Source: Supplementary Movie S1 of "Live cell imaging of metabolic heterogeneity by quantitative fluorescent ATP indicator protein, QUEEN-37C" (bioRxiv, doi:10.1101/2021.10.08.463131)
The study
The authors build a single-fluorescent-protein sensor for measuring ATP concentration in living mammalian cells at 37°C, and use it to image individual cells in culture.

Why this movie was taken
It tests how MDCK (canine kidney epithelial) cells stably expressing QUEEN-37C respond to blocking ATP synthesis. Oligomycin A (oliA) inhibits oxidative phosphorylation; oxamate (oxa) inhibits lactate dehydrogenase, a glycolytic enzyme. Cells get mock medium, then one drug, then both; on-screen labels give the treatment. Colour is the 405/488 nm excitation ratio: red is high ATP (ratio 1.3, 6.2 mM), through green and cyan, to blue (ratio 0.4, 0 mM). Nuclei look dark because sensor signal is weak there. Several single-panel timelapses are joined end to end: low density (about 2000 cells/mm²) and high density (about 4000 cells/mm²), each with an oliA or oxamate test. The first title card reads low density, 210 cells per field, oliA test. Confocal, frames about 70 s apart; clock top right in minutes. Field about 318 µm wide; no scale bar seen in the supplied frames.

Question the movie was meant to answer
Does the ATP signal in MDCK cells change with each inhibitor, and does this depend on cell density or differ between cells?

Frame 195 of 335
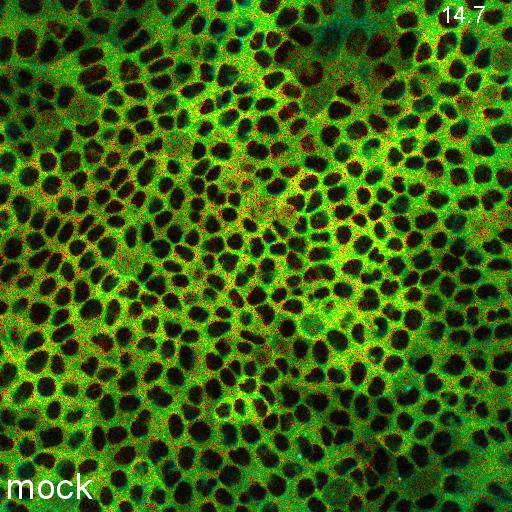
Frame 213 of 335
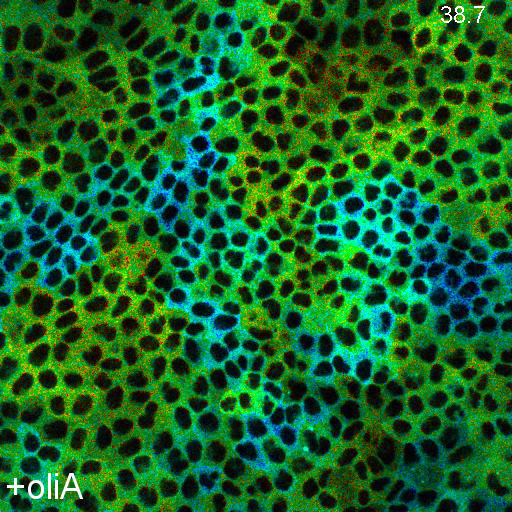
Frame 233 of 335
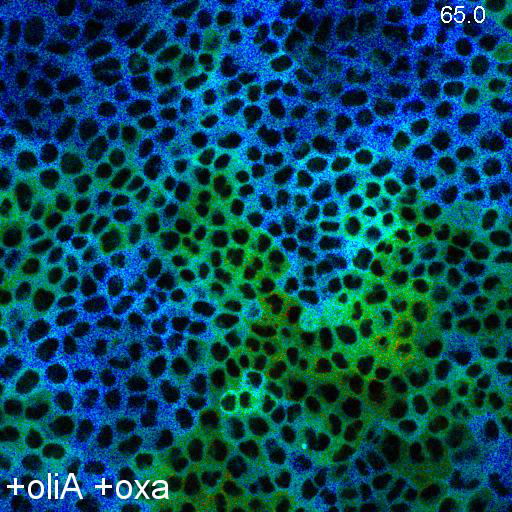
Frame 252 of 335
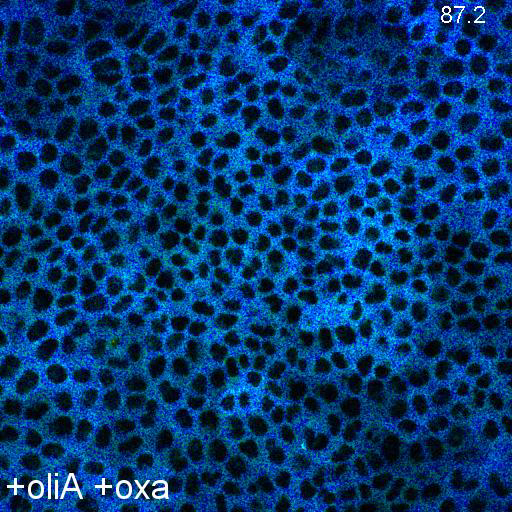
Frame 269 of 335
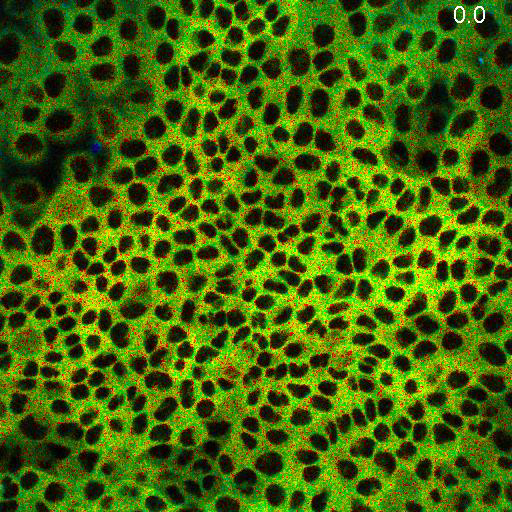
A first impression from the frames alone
Sensitivity order reverses: cells hit hardest by oligomycin outlast most neighbours when oxamate is added. Seen: oligomycin drops irregular groups to low ratio, and they partly recover by 58.5 min. At 65.0 min, just after oxamate, many cells that had stayed ATP-rich are near the floor while many of the earlier low groups still read intermediate. By 72.0 min all are at the floor. Inference: cells with fast glycolysis may exhaust NAD+ first, while oligomycin-sensitive cells have slower flux or a different redox buffer. The order in which cells fail would then report each cell's flux mode, which resting ATP hides. Slower oxamate uptake or fresh glucose could also explain it.

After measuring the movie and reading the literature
Cells that survive one poison fail first next
In one crowded sheet of kidney cells, patches that kept their ATP when mitochondrial ATP synthesis was blocked were mostly the first to lose it when glycolysis was blocked too, while patches already low in ATP held their level a minute or two longer.

What decides the cause was not measured: NADH, lactate flux and oxamate uptake are unseen, and no cell received both single drugs. What follows is a pattern in one sheet, with one partial repeat.

MDCK cells at high density look alike at rest, but blocking mitochondrial ATP synthesis with oligomycin splits the sheet into patches near 1.5 mM ATP and patches near 3.4 mM. Do they swap order when oxamate then blocks lactate dehydrogenase?

As groups, yes. In the first frame after oxamate, 122 of 134 resistant cells are near the floor, against 12 of 75 sensitive cells. Over 407 cells rho is -0.59, and no surrogate map in 1000 matched the map-level correlation. Sensitive cells have not changed on average (1.51 mM before and after); resistant ones have gone from 3.36 to 0.73. Lines cross, so this is no floor effect. The upper field fails earlier and position alone explains half the variance, but the contrast holds in the lower field alone, 44 of 53 against 7 of 42.

The claim must be narrowed. It is a contrast between patches, not a graded rule: among sensitive cells alone the relation is positive (+0.34), among the most resistant almost flat, and touching cells reverse at chance in absolute ratio (53%). Intermediate cells read highest at 65.0 min. Everything is at the floor by 68.5 min, and the first 4.2 min were not imaged.

It repeats in the one Movie S2 field clearly caught mid-collapse (477 cells, rho -0.45), there only in the upper half of the range. A second field is not significant; four are at the floor.

When oligomycin is the second drug, all cells are at the floor by the first frame, and so is the uniformly resistant low-density sheet after oxamate. The delay therefore belongs to oxamate's action in cells less reliant on glycolysis. The simplest reading is the paper's own axis, glycolysis versus mitochondria, seen twice in the same cells. NAD+ exhaustion, lower demand and slower oxamate entry are not separated, and resistant cells beside sensitive ones hold a little longer, which hints at local exchange.

Fig. 4D draws the crossing in rank-coloured traces; I found no remark on it in the text read. The supplementary figures are not in the supplied file. A fly wing-disc study found a milder relative. The observation is sound, short-lived and largely what known metabolic differences predict. Imaging through the exchange with an NADH reporter would test the cause.

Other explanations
(1) Oxamate entry or transporter differences between patches (about 25%): not excluded; could covary with the glycolytic programme. Resistant cells close to sensitive ones hold slightly longer (0.52 within 15 um, 0.43 beyond 40 um; rho -0.68), which fits local exchange or a graded state as well. (2) Drug-arrival gradient as sole cause (about 8%): it contributes. y against ratio at 233 rho 0.54; position explains 51% of that ratio, oliA response 39%, both 68%; for retained share 32, 64, 77%. It is insufficient, since the contrast holds in the lower field alone (44 of 53 against 7 of 42) and the lower-left resistant island fails within a slower neighbourhood. (3) NAD+ exhaustion as the rate-setting step, as first proposed: plausible but untested, a sub-case of the best explanation (about 25% of it). The paper itself suggests proton leak could regenerate NAD+ under both drugs. (4) Floor, scaling, drift or bleaching artefact (<3%): mean traces cross; resting ratio hardly predicts order (rho 0.09). (5) Sensor pH: above 7 with one drug, about 6.7 with both, where the sensor under-reports ATP loss. More acid glycolytic cells should then read too high, the wrong direction (inference); pH was not measured in these cells. (6) Higher ATP simply being spent faster: cannot be separated, though alone it gives convergence rather than crossing.

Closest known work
Nearest opened: PMC9638854 (passages read), Drosophila wing disc, ATP FRET sensor. Organizer regions hold ATP longer under antimycin A by glycolysis; with glycolysis also blocked they decline slightly faster (lower Hill coefficient, equal half-life), read as higher consumption. Same: the region best at surviving OXPHOS block loses that advantage, and slightly reverses, when both are blocked. Left as new: a strong crossing between spontaneous patches of clonal mammalian cells in one sheet, under sequential drugs. PMC6302548 (passages): losing LDH and complex I NAD+ regeneration together depletes ATP in bulk cancer cells; gives the NAD+ idea, not the order. PMC5730373 (passages): single MCF10A cells, AMPK and NADH fluctuations under inhibitors; no sequential oliA-oxamate order in the passages read. PMC6255871: abstract only. Source preprint Fig. 4D: draws the crossing without comment.

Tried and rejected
Graded single-cell rule: rejected, since within-class rho is +0.34, -0.11 and -0.13 and adjacent pairs reverse at chance in absolute ratio (53%). Smooth drug-arrival gradient alone: insufficient. Nuclear area (rho -0.10) and resting ratio (0.09) as predictors. Drift and floor effects. Floor-frame order: rho -0.39 but 5-95% range 0.418-0.459, ignored. Order in low-density and oxamate-first tests: already at floor in the first frame, uninformative. An early-ratio rho of -0.67 in my first draft was wrong; the computed value is -0.64. Literature searches found no direct report of this reversal.

